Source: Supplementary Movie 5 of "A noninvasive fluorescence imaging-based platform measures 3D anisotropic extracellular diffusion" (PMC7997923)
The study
The authors bleach a small volume of fluorescent dye inside solutions, tissues or scaffolds, image the surrounding volume quickly in 3D, and use the images to calculate how fast the dye diffuses in each direction.

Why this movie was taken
It is an example recording from healthy tendon, the untreated group in a comparison with heat-treated tendon. The sample is a fascicle excised from a rat tail (Sprague Dawley), stained with sodium fluorescein (376 Da) in 60% glycerol/PBS, which also clears the tissue. Green is fluorescein fluorescence; no cells or fibres are labelled. A region of about 10 × 10 × 10 µm at the centre was bleached for 1 s before the movie starts. Each postbleaching volume is divided by its prebleaching image. The view is one cube (76 µm per side) with cut planes through it; axes are not labelled. 70 volumes, 8 per second; printed clock 0 to 8625 ms. Scale bar 20 µm.

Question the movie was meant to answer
How does the fluorescence in and around the bleached region change over time, and is any change the same in all directions?

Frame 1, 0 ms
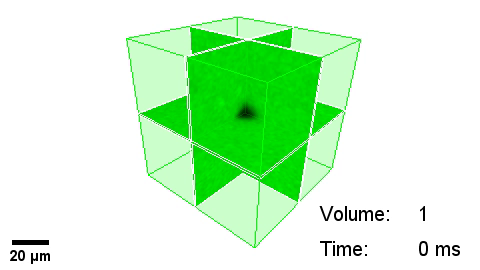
A rat tail tendon fascicle is mostly extracellular matrix: long type I collagen fibrils packed nearly parallel, with proteoglycans and fluid between them and sparse rows of tenocytes. In living tendon, which has few blood vessels, small solutes reach those cells largely by diffusing through the fluid between fibrils. Fluorescein, at 376 Da, stands in for such a solute. It should move more easily along fibrils than across them, where its path must wind around collagen, though for so small a molecule the difference may be modest. The glycerol makes the fluid roughly ten or more times as viscous as water, so the dye's absolute speed here is not its speed in the living tissue.

The tissue now holds a steep, local deficit of fluorescent dye: the centre is nearly dark, about 10 µm across, while fluorescein elsewhere remains close to its prebleach level. The deficit's soft edge probably reflects exchange of bleached and intact molecules during the 1 s bleach, plus optical blur. Its three-cornered look comes from cut planes meeting there, so it says nothing about fibre direction. The even surroundings do not mean uniform matrix, because dividing by the prebleach image removes fixed staining differences. Refilling of this deficit, and its shape over time, will report diffusion along each axis.

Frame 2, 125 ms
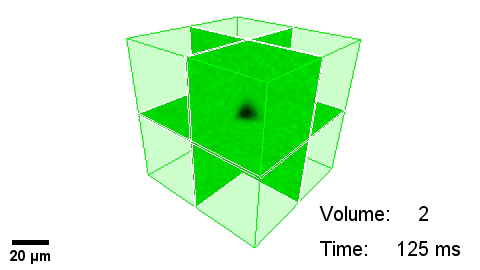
Dye exchange between the bleached core and the surrounding matrix has made no measurable headway in this first eighth of a second. The core is still nearly dark and about as wide as before; if anything it is a trace darker, which is within the variation between volumes. No direction has pulled ahead.

Molecules are surely moving, but random steps take time to cross several micrometres, so intact fluorescein should first replace bleached dye at the rim and reach the middle later. In the study's tissue-free recording, fluorescein in 55% glycerol spreads at roughly 30 µm²/s and loses about a sixth of its central deficit in the same 125 ms, although that deficit is larger. In 60% glycerol it should be only somewhat slower, perhaps 20 µm²/s, or about 2 µm along any axis in this time. The persistent dark core therefore hints that collagen and proteoglycans slow the dye further, by obstruction or weak binding. The core is still above the bottom of the display range, so saturation is unlikely to hide early refilling.

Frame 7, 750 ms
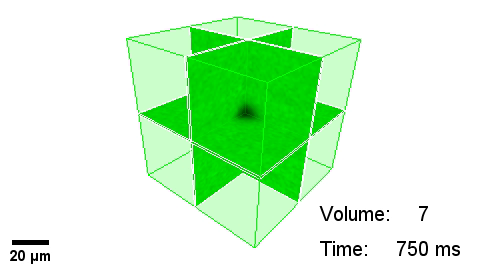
Fluorescein is now visibly exchanging between the bleached core and the surrounding matrix. The core lightens gradually from nearly black to very dark, and its margin becomes softer. Bleached molecules wander out as fluorescent ones wander in, so the deficit should become shallower and broader rather than close from its edges like a wound. No sudden inflow or drift of the deficit appears, which fits random motion better than fluid flow.

The slowness strengthens the earlier hint of hindrance. Dye moving at a few tens of µm²/s would have erased most of a deficit this size by 750 ms, whereas the core remains strongly dark. An effective rate nearer a few µm²/s is a rough guess. Densely packed collagen probably lengthens the dye's path, and reversible binding may hold some of it; glycerol could add to this by drawing water from the matrix and tightening it.

The rim's softening is too slight, and the oblique view too distorting, to show faster spread along any axis.

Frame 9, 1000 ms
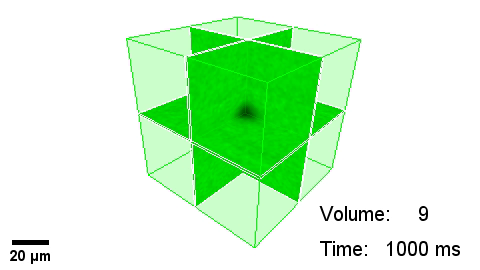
Fluorescein exchange continues too slowly to change the bleached region much over this quarter second. The core is at most a shade lighter and its margin a little softer, differences close to the variation between successive volumes. The dark centre stays in place, so there is still no sign of bulk flow.

Small change is what the earlier rough estimate predicts: at a few µm²/s, a molecule would move only about 1 µm along any axis in 250 ms. As mixing softens the concentration gradient, net exchange should also slow, although each molecule keeps moving at the same pace. A deficit this dark after a full second supports hindered movement in the matrix, but cannot separate obstruction by collagen from reversible binding. Nor does it show a permanently trapped fraction, which only a lasting deficit late in the recording would suggest.

No direction visibly leads, but so little spread is a weak test of anisotropy.

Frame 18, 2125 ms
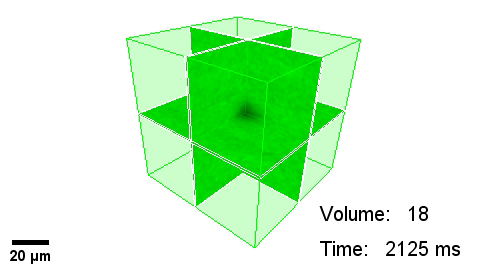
Fluorescein exchange has now clearly diluted the deficit: over about 1.1 s the core lightens steadily from very dark to a mid-dark shade, losing about a quarter of its remaining depth, and its edge fades more gradually into the surrounding matrix. Its depth is now about half of what it was at 0 ms. The lightening continues without a jump and the darkest point stays in place, which again fits diffusion rather than flow. At least part of the dye in the core must be mobile, although the remaining deficit cannot yet be called trapped dye.

The core lightens more obviously than the deficit widens. Diffusion in three dimensions predicts this, because a modest spread along every axis multiplies into a much larger volume: widening by about a quarter on each axis would roughly halve the central deficit. Some bleached dye recovering in place could also lighten the core, but would not soften its rim.

The same geometry makes anisotropy hard to see by eye. Measured along the cut planes, however, the deficit is starting to spread unequally: since the first volumes it has widened by about a third along one horizontal axis, but by less than a fifth along the other two. This is the first hint of faster diffusion in one direction, and is still close to the measuring error.

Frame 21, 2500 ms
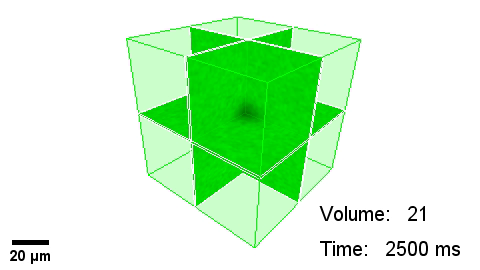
Fluorescein keeps diluting the deficit, but only slightly over these 375 ms: the core is perhaps a shade lighter, having lost about a tenth of its remaining depth. The dark centre remains distinct and in place, with no sign of flow. As the gradient flattens, net exchange should slow even though individual molecules move as before, so slower lightening alone would not show that the remaining dye is bound.

The matrix farther out stays close to its prebleach level. A cube 76 µm wide holds roughly 400 times the volume of the nominal bleached region, so bleached molecules that escape become too dilute to see, while intact dye is plentiful. If all the dye is mobile, the core should therefore eventually return almost fully to its prebleach level, and a lasting dark centre would point to trapped dye. The slight lead of one horizontal axis persists in the deficit's measured width, but it is too small to see by eye.

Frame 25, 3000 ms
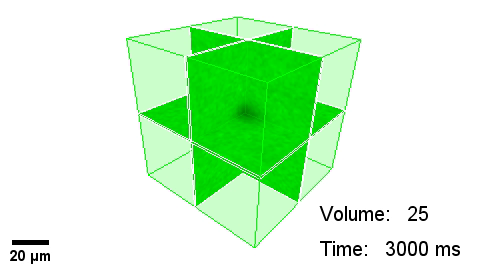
Fluorescein exchange continues without a clear visible step over this half second. The core stays mid-dark, lightening by a shade at most, and its margin still fades smoothly into matrix near its prebleach level. The dark centre also keeps its place, again giving no sign of flow. Small differences in the deficit's outline come and go between successive volumes, but beneath them the unequal spread is growing: since the start the deficit has widened by about half along the leading horizontal axis, and by about a third or less along the other two.

So little change does not mean that exchange has stopped. If the dye diffuses at roughly 3 µm²/s averaged over directions, a deficit of this size should lose only about a tenth of its remaining depth in 500 ms, which is hard to see by eye and is about what the core loses. A fraction of dye held for seconds on collagen or proteoglycans could look the same at this stage. Later volumes should help separate them: mobile dye would keep filling the core, whereas bound dye would leave a lasting dark centre.

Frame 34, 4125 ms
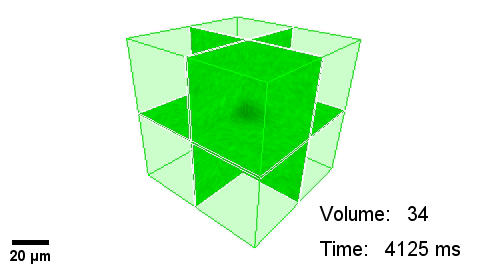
Fluorescein keeps refilling the bleached core: over about 1.1 s the centre lightens by a small but visible step, losing about a fifth of its remaining depth, and its margin fades more gradually into the surrounding matrix. The lightening builds up across successive volumes while the deficit stays in place, so exchange by diffusion still explains it better than flow.

This continued filling shows that the slow stretch before 3000 ms was not a plateau, and it weakens the case for a large fraction of dye trapped in the core. A rate of about 3 µm²/s predicts a loss of this size. Brief, repeated binding to matrix remains possible, because it would slow the dye without leaving a lasting dark centre.

The deficit is now measurably drawn out. Since the start it has widened by about 60% along the leading horizontal axis, against less than 40% along the other horizontal axis and the vertical one. In the study's tissue-free glycerol recordings, shown in the same view, that axis instead lags the other horizontal one, so the lead probably belongs to the tissue. Faster movement along the collagen is the likeliest cause, though the fibres themselves are not labelled.

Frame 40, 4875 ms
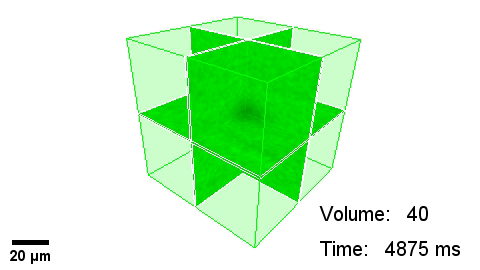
Fluorescein exchange continues slowly: over these 750 ms the core lightens by no more than a faint shade, losing about a tenth of its remaining depth. At about 3 µm²/s the deficit should lose about an eighth and widen by a few percent, so this near-standstill to the eye does not reveal a bound fraction. The dark centre stays in place, again without any sign of flow.

The matrix around it is not only noisy. Faint dark bands a few percent deep flicker on and off in fixed places, for example at 4375 and 4750 ms, as one did at 375 ms. They run parallel in both cut planes that contain the leading axis of spread, so they probably follow long structures in the tissue, such as collagen bundles or rows of cells, although stripes in the light sheet could also line up this way. They do not grow out of the core, so they are not dye moving along fibrils.

The deficit stays longer along that same axis. Dye spreading faster along collagen would produce this, and the agreement between the bands and the long axis supports that reading without proving it.

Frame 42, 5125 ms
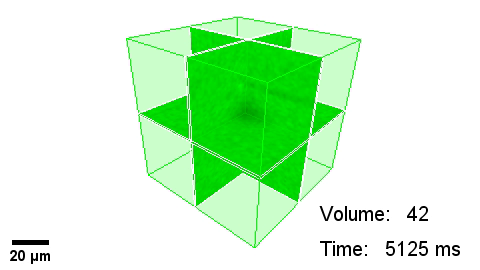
Fluorescein exchange makes no visible headway in this quarter second: the core keeps about the same shade, soft margin and position. At about 3 µm²/s, the deficit would lose only about 4% of its remaining depth, so this stillness says nothing new about bound dye.

The dark band in the matrix beside the deficit returns more strongly, about 6% deep and some 16 µm from the bleach centre, but it should not be read as bleached dye racing along collagen. It darkens within a single volume and reaches tens of micrometres, whereas dye at that rate would move only about 1 µm along an axis in 125 ms. Diffusion would also build up gradually from the core. Because it returns to the same place, the band more probably marks a fixed structure in the tissue. A tiny shift of the tissue against its prebleach image would uncover that structure's staining, and flickering light-sheet illumination could look similar. The band runs parallel to the axis along which the deficit has spread most.

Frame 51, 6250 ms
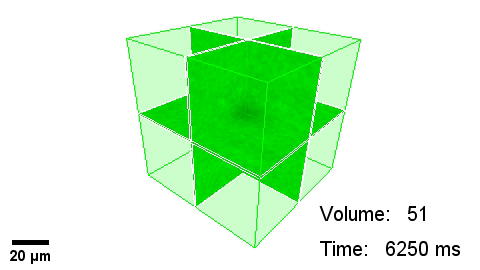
Fluorescein keeps diluting the deficit, though slowly: over about 1.1 s the core lightens by a faint shade, losing about a sixth of its remaining depth, and its soft margin blends a little further into the surrounding matrix. This is what about 3 µm²/s predicts. The remaining dark centre could still be unfinished mixing or dye held on the matrix for seconds. It stays in place, again without any sign of flow.

The dark band beside the deficit weakens, nearly vanishes at 5375 ms, returns faintly by 5625 ms and clearly at 6000 ms, and has almost gone by 6250 ms, always in the same place. Bleached dye spreading along collagen would smear out steadily and could not regather into a line, so this flicker strengthens the case for tiny, repeated tissue shifts or illumination changes. The band is therefore no evidence of transport in itself. The evidence for direction is the deficit's own shape: averaged over these volumes it stays longer along one horizontal axis than the other, the opposite of dye in tissue-free glycerol.

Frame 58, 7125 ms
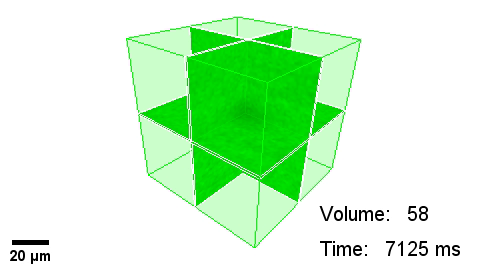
Fluorescein continues to dilute the deficit. Over these 875 ms the core lightens by about a faint shade and its margin merges further into the surrounding matrix. Part of the apparent difference may be noise between volumes, but it continues the earlier trend. The darkest point stays in place, so bulk flow is still not needed to explain the refilling.

At about 3 µm²/s, the deficit would lose about a ninth of its remaining depth over this interval. Even with every molecule mobile, it would still keep roughly a fifth of its starting depth after 7 s, which is about what remains. The faint centre therefore needs no trapped dye, although a small, slowly released fraction would look the same.

The fading deficit is still measurably longest along the leading horizontal axis, the one the bands follow. Its contrast now approaches the mottling of the matrix, so this lead can no longer be judged by eye and varies between volumes.

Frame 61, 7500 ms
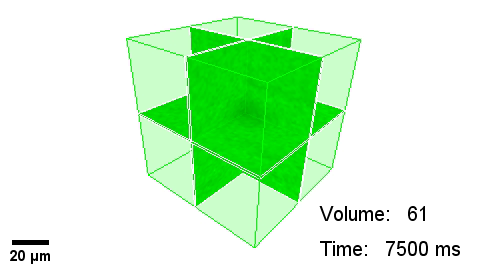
Fluorescein exchange makes no clear visible headway over these 375 ms: the core keeps a faint, soft-edged deficit of about the same shade and in the same place. At about 3 µm²/s, it would lose only about 5% of its remaining depth, less than the flicker between volumes. This pause therefore neither shows a plateau nor reveals bound dye. Because the core does not lighten further, part of the apparent step at 7125 ms was probably noise.

The faint bands in the surrounding matrix are weak here and do not trace dye moving along collagen. The deficit is still a little longer along the axis they follow, but in so shallow a deficit the difference is near the measuring error of a single volume.

The slowness should not be carried over directly to living tendon. In a watery fluid ten or more times less viscous, the same matrix would probably let this solute mix several times faster, although glycerol may also have altered the spacing between fibrils.

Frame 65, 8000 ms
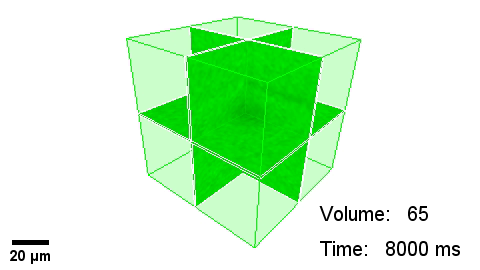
Fluorescein exchange makes no clear visible headway over this half second: a faint, soft-edged deficit remains in the core, in the same place. Its two horizontal widths are now too noisy to compare in one volume. At about 3 µm²/s it would lose only about 6% of its remaining depth, so this stillness does not reveal trapped dye.

The dark band in the matrix beside the deficit deepens again within a single volume, at 8000 ms, in the same place as before. It is too sudden and long to be bleached dye moving along collagen. Its recurrence at a fixed position again points to a small tissue shift that uncovers fixed staining differences, or to uneven illumination.

Refilling a region this small over seconds does not mean the whole fascicle would mix as fast, because diffusion time grows with distance squared. A solute entering from the fascicle surface must also move across the fibrils, the slower direction if the deficit's long axis follows the collagen. At roughly 2 µm²/s it would need well over an hour to diffuse 150 µm inward in this glycerol, and probably several times less in watery tissue fluid.

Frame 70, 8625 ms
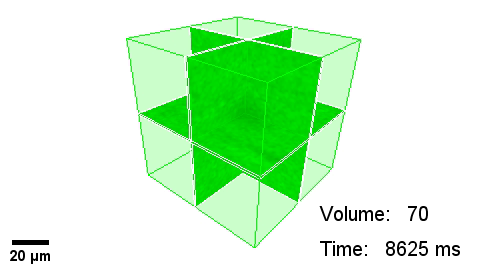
Fluorescein exchange has replaced most of the bleached dye in the core by the end of the recording, although mixing is not complete. Over these last 625 ms a faint, soft-edged deficit stays in place, perhaps a little paler in the final volume. The band beside it fades after 8000 ms, returns at 8500 ms and fades again at 8625 ms, when a parallel band in another cut plane darkens. Dye spreading steadily along collagen could not do this.

Across 8.6 s, a nearly dark core has lightened gradually without drifting, as diffusion predicts and flow does not. Its depth falls to about a sixth while its volume grows to match, so bleached dye has spread out rather than recovered in place. Most of the dye is therefore mobile. The rates measured here predict a remnant of this size with no trapped dye, so the recording ends too early for the lasting-deficit test suggested in earlier notes.

The spread was not equal. One horizontal axis, the one the bands follow, widened most; compared with dye in tissue-free glycerol, diffusion along it is roughly twice as fast as along the other two. That axis is probably the collagen direction, but the fibres are unlabelled. This movie alone cannot show what heating changes.

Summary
Tendon is mostly parallel collagen fibrils with proteoglycans and fluid between them. Small solutes reach its sparse cells largely by diffusing through that fluid, and fluorescein stands in for such a solute here. At 0 ms the bleached core is nearly dark and about 10 µm across, within matrix close to its prebleach level. Bleached and intact dye molecules then exchange by random motion. The core is still very dark at 1000 ms, about half its starting depth by 2125 ms, a third by 4125 ms, and only a faint, diffuse shadow by 7125 ms. At 8625 ms about a sixth remains. Visible change slows as the concentration gradient flattens, although each molecule probably moves at the same pace throughout. The deficit fades in place without drifting, and becomes wider as it becomes shallower, which fits diffusion and gives no sign of fluid flow. Because the surrounding matrix holds far more intact dye than was bleached, it can refill the core while staying near its prebleach level.

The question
The change over time is clear: fluorescence in the core recovers gradually and most of the deficit disappears, as comparing 0, 2125, 4125 and 8625 ms shows. Around the core the deficit widens and softens, while matrix farther out stays near its prebleach level. Recovery is incomplete at the end.

The change is probably not the same in all directions. By eye no axis leads, but measured along the cut planes the deficit widens most along one horizontal axis, by about 60% at 4125 ms against less than 40% along the other two. The oblique view distorts such widths, so the study's tissue-free fluorescein recordings are a useful check: there the same axis lags the other horizontal one. Allowing for this, dye moves roughly twice as fast along that axis as along the other two, which hardly differ from each other. This is the pattern expected of parallel fibres. I am moderately confident of the direction and less so of the ratio, because this is one sample seen on three quarter-planes. The fibre direction is unmarked, so calling this axis the collagen axis is an inference.

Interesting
First, the matrix slows the dye strongly. Averaged over directions it moves at about 3 µm²/s here, against about 30 in the study's 55% glycerol without tissue and about 4 in 80% glycerol; in 60% glycerol perhaps 20 would be expected. Collagen may lengthen the dye's path, or brief binding may hold it back, or glycerol may have tightened the matrix. I am confident of the slowing but not of its cause. Comparing fluorescein with an inert dye of similar size, in tendon and in 60% glycerol alone, would test this.

Second, the anisotropy is much weaker than the near-parallel packing of fibrils might suggest. Simulations of water in tendon also give diffusion that is more even between directions than the fibres themselves (PMC13015558). Imaging collagen by second-harmonic signal in the same volume would show whether the fast axis is the fibre axis.

Third, dark bands in the matrix come and go throughout (for example at 375, 5125 and 8000 ms), always in the same places and parallel to the fast axis. They are too sudden to be dye spreading. They probably mark fixed, lengthwise structures uncovered by small tissue shifts, with uneven illumination as the alternative; confidence in either is low. Recording unbleached fascicles while tracking collagen would distinguish them.

Fourth, the remnant at 8625 ms is what mobile dye alone would leave, so any dye trapped for many seconds is probably a small fraction. Recording for about a minute, with a dim control for imaging bleaching, would settle this.

